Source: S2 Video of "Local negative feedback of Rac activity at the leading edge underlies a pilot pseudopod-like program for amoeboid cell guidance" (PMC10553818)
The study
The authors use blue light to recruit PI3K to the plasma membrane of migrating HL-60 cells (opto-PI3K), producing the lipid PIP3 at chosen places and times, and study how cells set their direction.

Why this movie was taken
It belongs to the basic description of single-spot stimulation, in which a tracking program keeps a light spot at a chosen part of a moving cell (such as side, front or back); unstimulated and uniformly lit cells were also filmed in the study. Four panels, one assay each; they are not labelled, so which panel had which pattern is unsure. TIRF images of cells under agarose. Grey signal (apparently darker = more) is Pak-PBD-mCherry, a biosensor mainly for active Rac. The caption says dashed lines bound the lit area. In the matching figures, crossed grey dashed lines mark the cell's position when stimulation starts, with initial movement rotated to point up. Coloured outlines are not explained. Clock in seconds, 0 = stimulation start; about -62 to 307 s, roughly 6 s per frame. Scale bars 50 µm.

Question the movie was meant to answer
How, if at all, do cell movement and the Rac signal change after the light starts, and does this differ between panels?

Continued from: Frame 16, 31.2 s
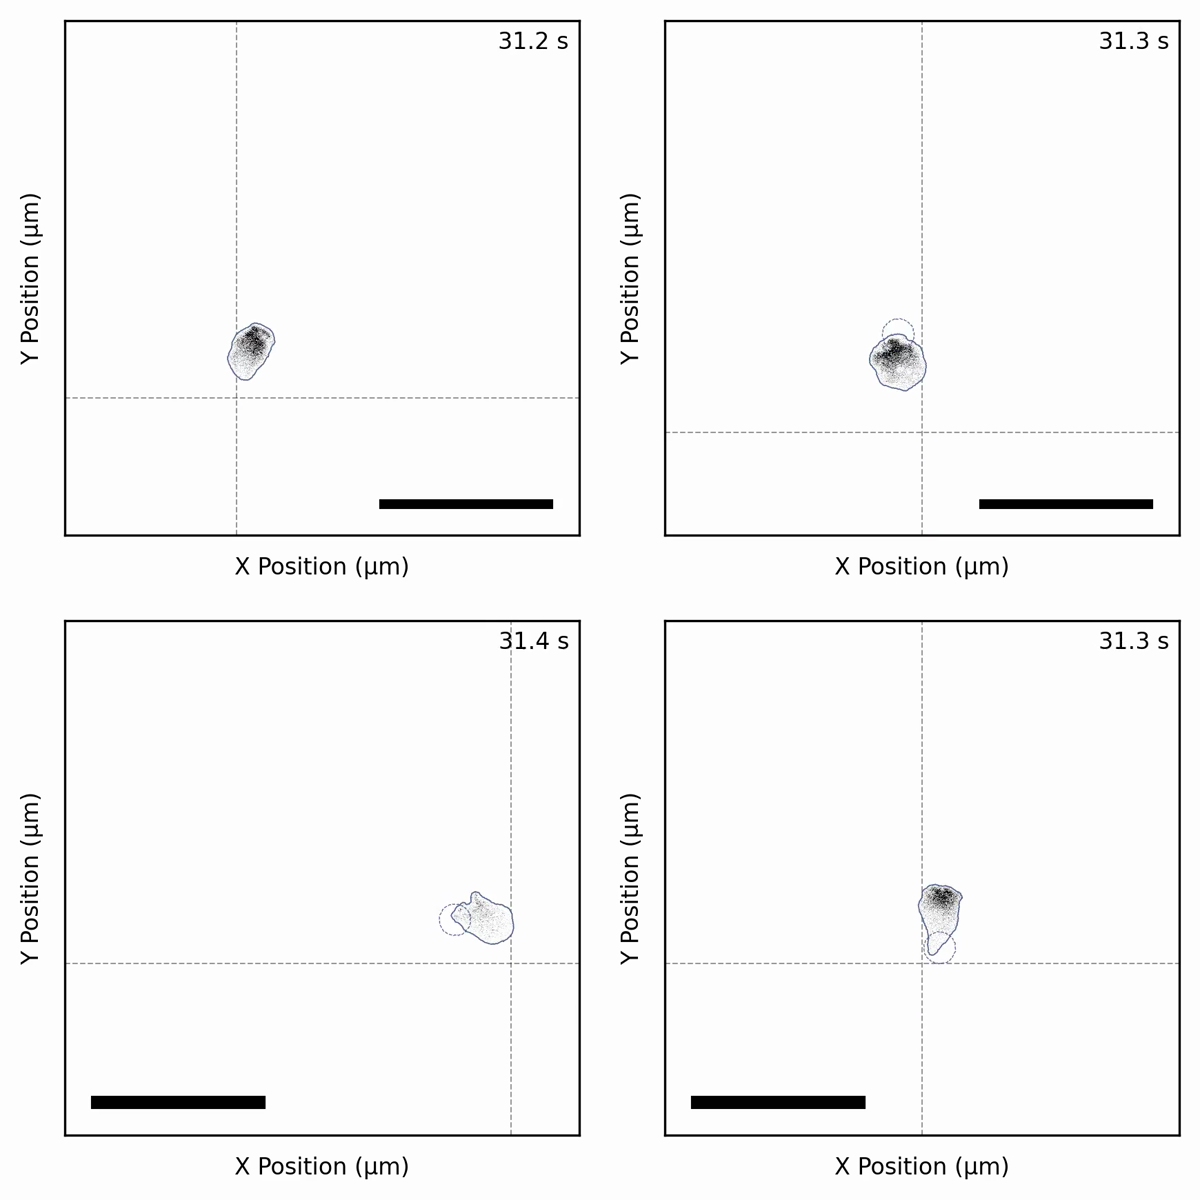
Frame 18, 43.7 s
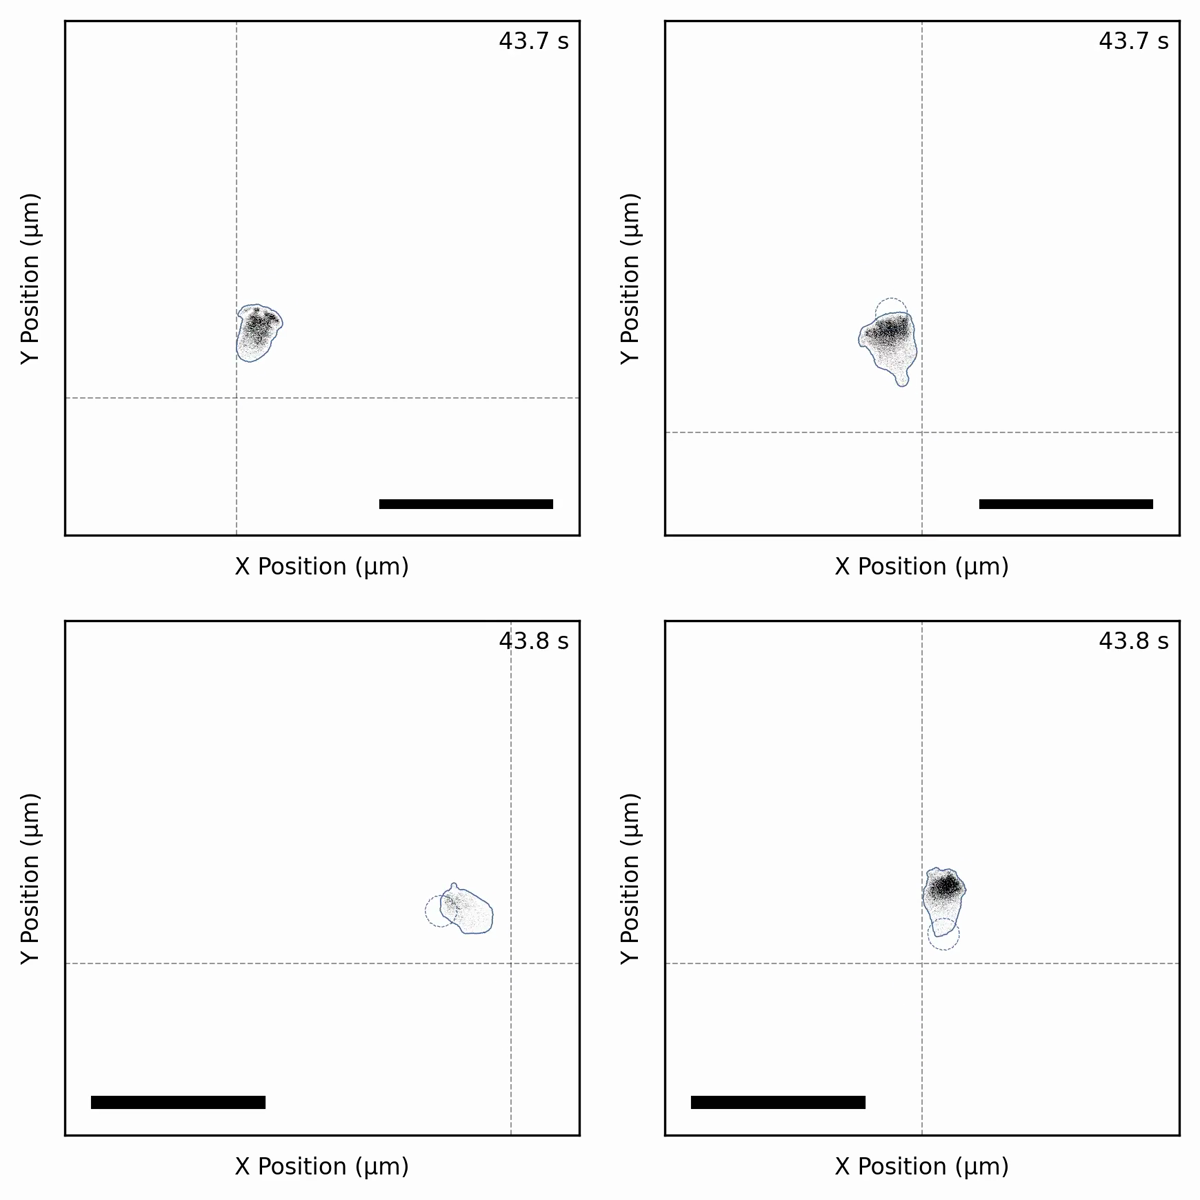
Front-directed PI3K appears to sustain a strong front in the upper-right cell without endlessly accelerating it. Active Rac joins into a band across the whole front, including a flank outside the spot, as expected if feedback spreads beyond the input. The front gains about 6 µm (0.5 µm/s), down from its 0.7 µm/s burst but still above its pre-light pace. A tail stub reappears about 2 µm behind the earlier rear, so the retraction I described may partly have been lost membrane contact in TIRF.

The side-lit cell now travels mainly toward its spot. It forms a point there, then a blunter front. Its Rac, though faint, is now about three times stronger at the lit end than at the opposite end, where the two were nearly equal at light onset, while its rear advances about 6 µm. This strengthens, but does not prove, light steering.

The rear-lit cell advances 5 µm at both ends, and its frontal Rac returns to about its pre-light level in a focus set back from the leading edge, with none evident in the lit rear. The early dip was therefore brief, and its polarity still resists. The spotless cell spontaneously broadens its front and straightens its course.

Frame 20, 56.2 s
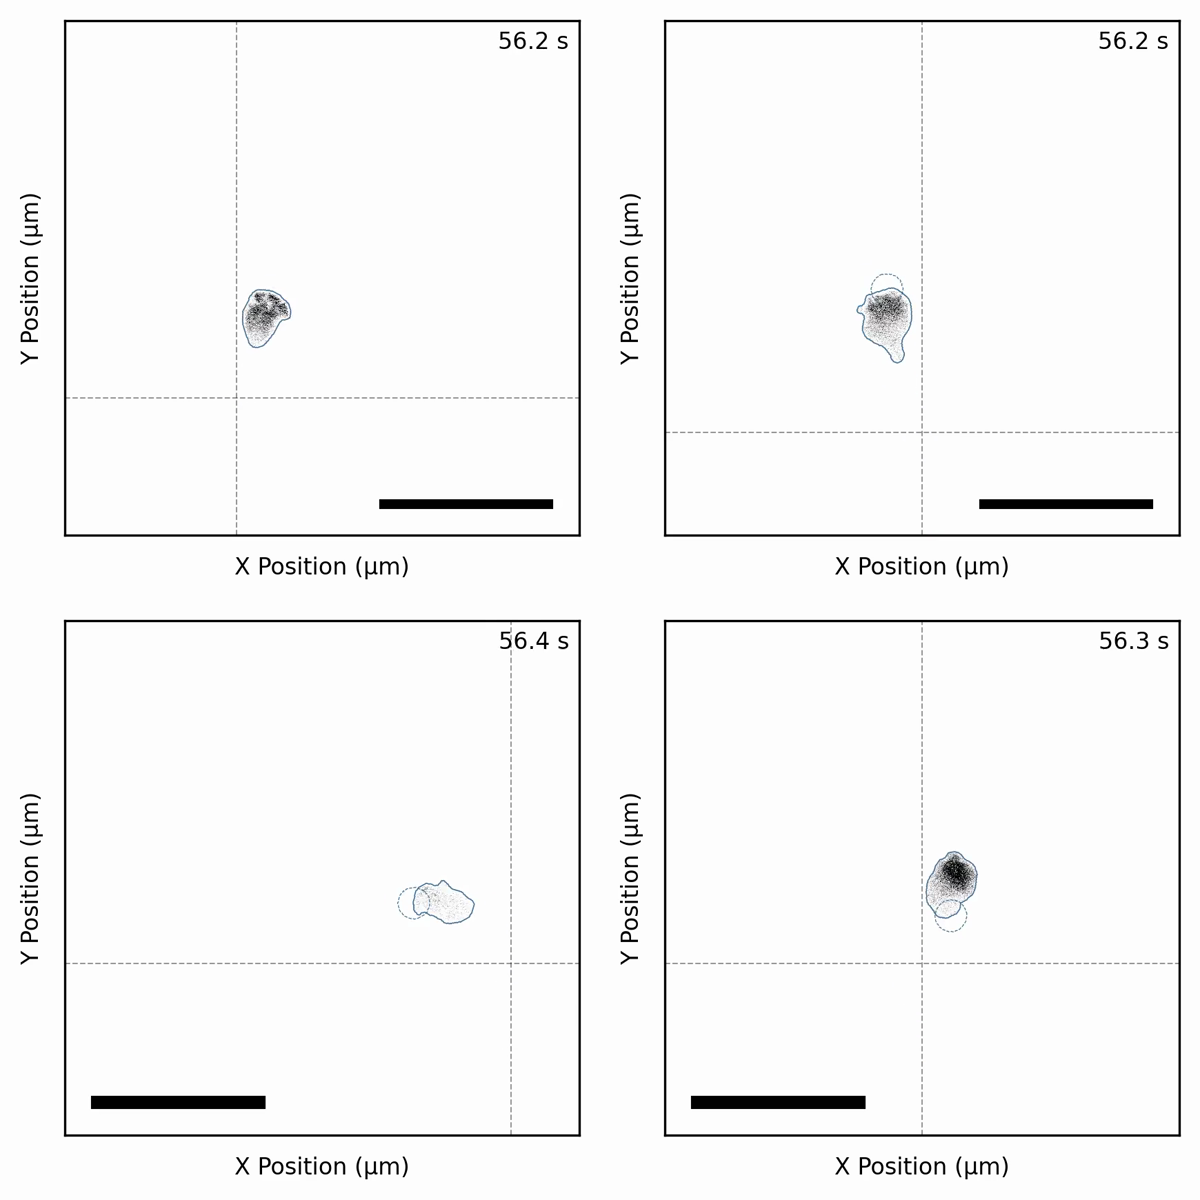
Front-directed PI3K still steers the upper-right cell, but the Rac response to it is subsiding although the light stays on. Active Rac withdraws from the flank outside the spot by 50 s and fades to a weaker central patch, while that flank collapses to a small spike. Local inhibition or adaptation probably trims the spread I described, though reduced membrane contact could also dim it. Front and tail each still advance about 7 µm (0.55 µm/s), so speed does not track Rac brightness.

The side-lit cell persists toward its spot: its front gains 7–8 µm and its rear 5–6, while its competing spike flattens. Its faint Rac enrichment fades, so motion supports steering better than the sensor does.

The rear-lit cell still does not reverse. Its ends advance 4–5 µm, it shortens and broadens, and Rac moves closer to the original front, with none concentrated in the lit rear.

The spotless cell forms a frontal Rac band, then breaks it into patches as one front corner bulges sideways, renewing its spontaneous front cycling.

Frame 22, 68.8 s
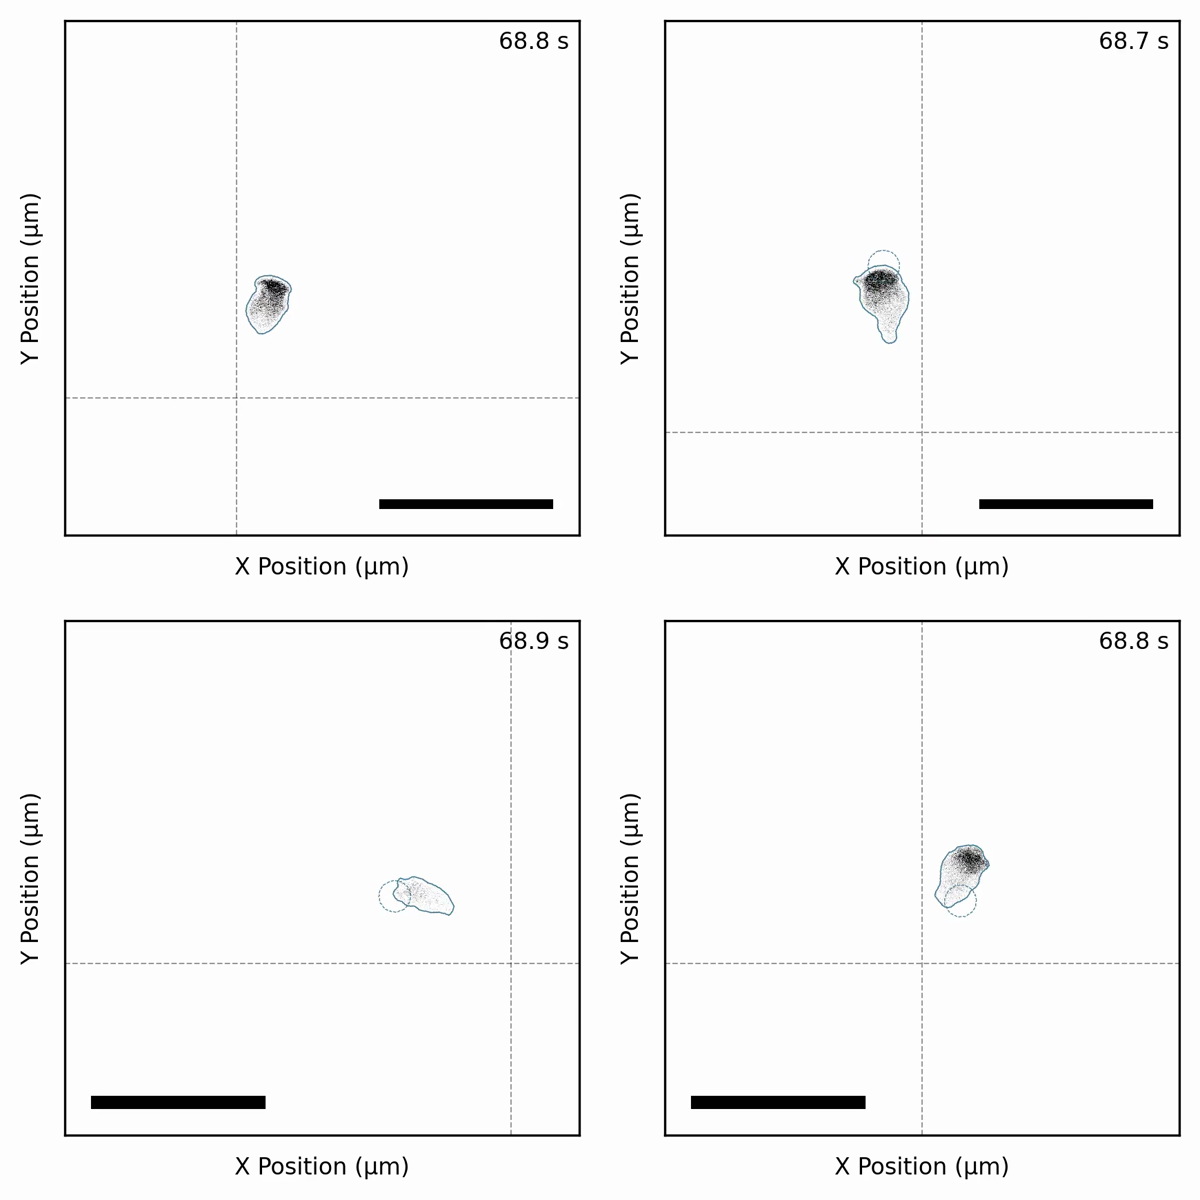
Front-directed PI3K keeps the upper-right cell's leading edge in command while a rival protrusion loses. By 62 s its side spike swells into a lobe carrying a little Rac signal and the lit front turns ragged. Six seconds later the lobe is a spike again and active Rac forms a strong band in the lit front. My "subsiding" response was therefore only a dip; feedback plus competition for shared components could restore it. Speed stays near 0.5 µm/s.

The side-lit cell absorbs its competing spike into its leading end, narrows and advances about 6 µm at both ends, still toward the spot. Its faint Rac is again about three times stronger at the lit end than at the rear, so that fading was also brief.

The rear-lit cell still does not reverse, but it veers: Rac falls by about a third and moves toward one front corner, which bulges outward, while the lit rear stays low in Rac. Rear input might contribute, but the spotless cell shows similar spontaneous shifts: its scattered patches gather into one front-corner focus, then a frontal band, as it advances 4 µm.

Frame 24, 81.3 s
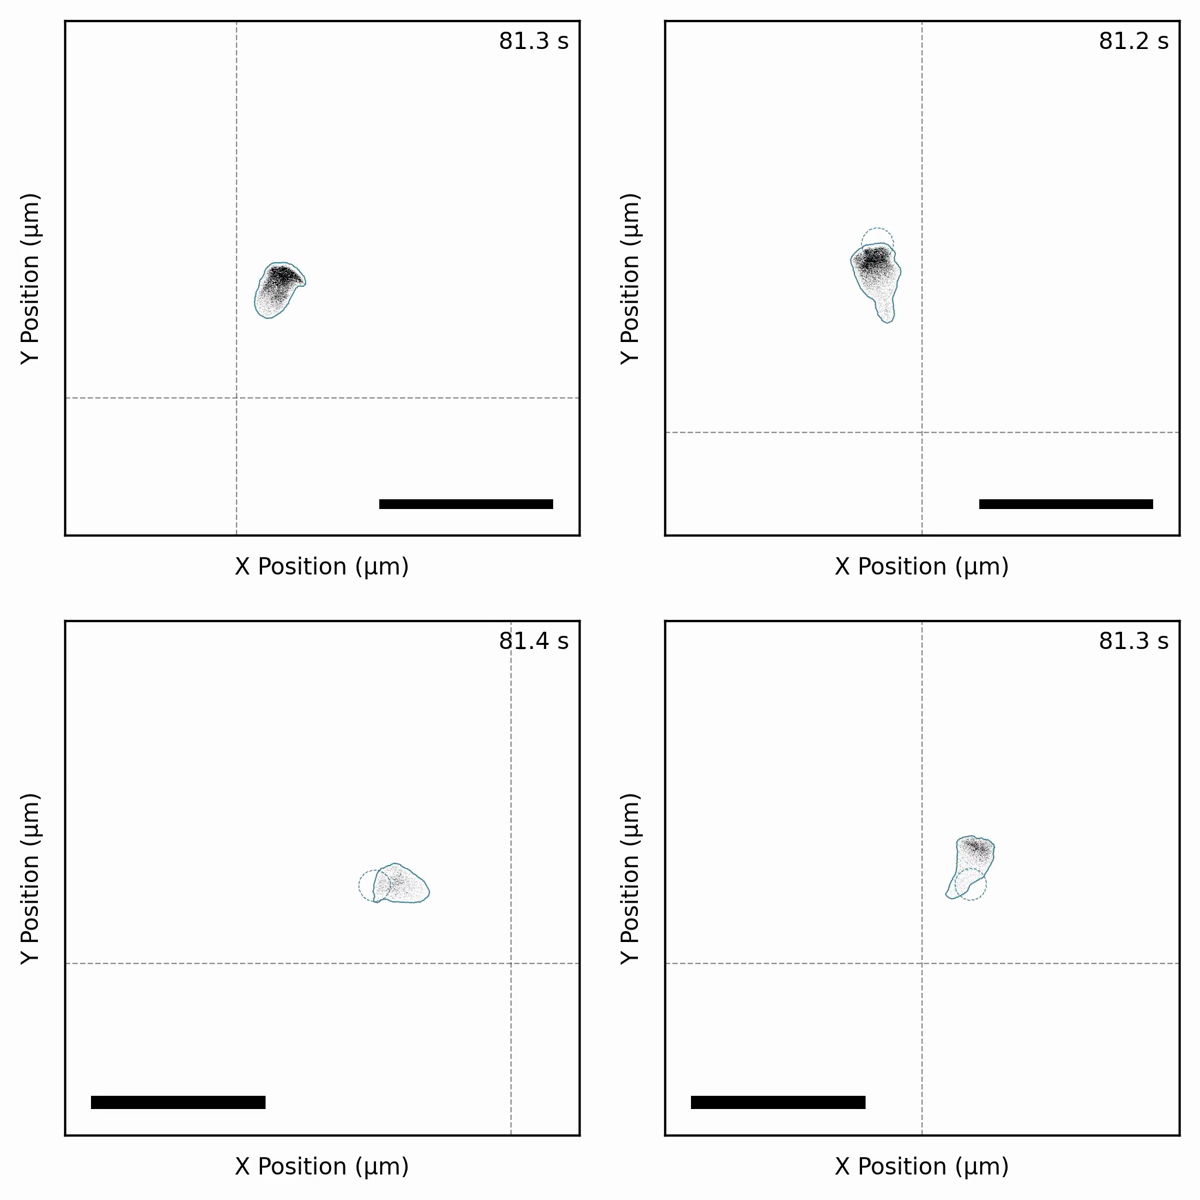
The rear-lit cell shows its second loss of frontal Rac since the light came on, again without a rear front replacing it. Its frontal Rac fades after the edge turns ragged, leaving a pale patchy band, while both ends advance only about 2.5 µm (0.2 µm/s, half the earlier pace). Competition for shared front components or long-range inhibition could explain this, but no Rac focus appears in the lit rear, which narrows to a slanted tail, and the dip could be spontaneous.

The front-lit cell absorbs its side spike as Rac spreads toward that flank, then recedes from it. Front and tail each gain about 6 µm, so the lit front stays dominant.

The side-lit cell raises a side lobe with faint Rac at 75 s, then merges it into a broader front, moving 6–7 µm toward the spot. The spotless cell extends its Rac-rich front into a hooked corner and veers gently, again turning without a spot.

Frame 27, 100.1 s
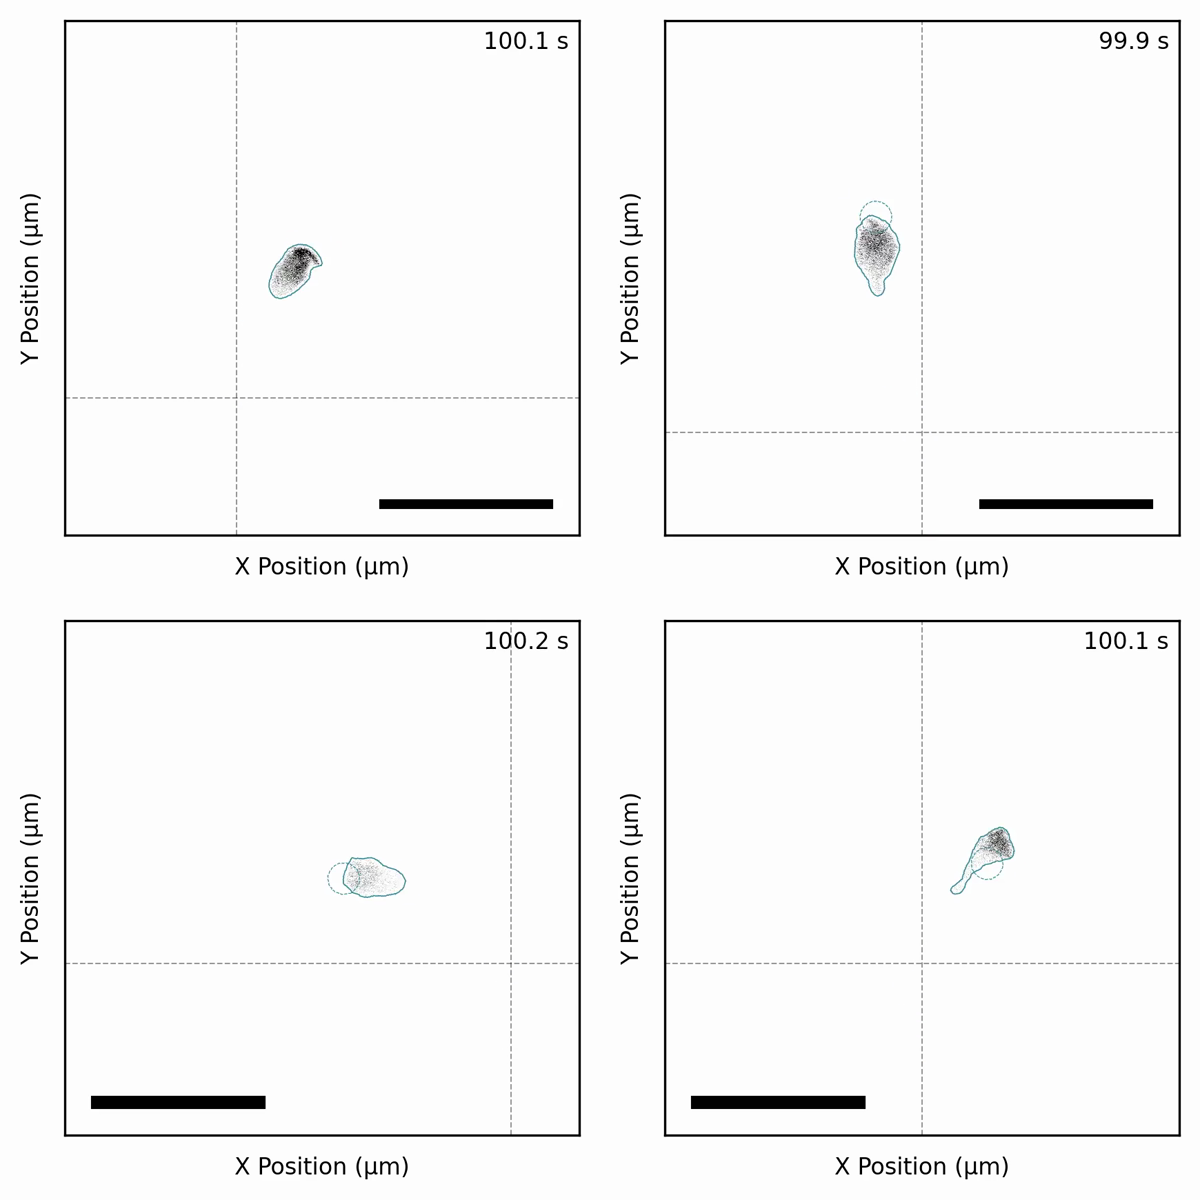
The rear-lit cell recovers its front and turns rather than reversing. Active Rac fades further by 88 s as the cell's contact area falls to about half its size at 75 s, so loss of contact may add to the dip. Then the edge splits into lobes and Rac re-ignites beyond the spot as the front swings about 6 µm sideways, taking the heading about 50° from the original course. The weakening I tentatively linked to rear PI3K was therefore temporary. The rear tip moves only 1–2 µm, drawing out a thin tail, probably still adherent. The spot now lies against the cell body's flank, mostly off the tail, so side input might help the turn, but spontaneous reorganization could also explain it.

In the front-lit cell, Rac again falls at the lit edge despite continued light: a strong band at 87 s becomes diffuse and set back as the front tapers. Both ends still gain about 8 µm (0.4 µm/s), so migration outlasts the Rac peak; local inhibition or reduced membrane contact could explain the loss.

The side-lit cell keeps moving toward its spot, gaining 7–9 µm with faint frontal Rac. The spotless cell absorbs and remakes its Rac-rich hook while still veering.

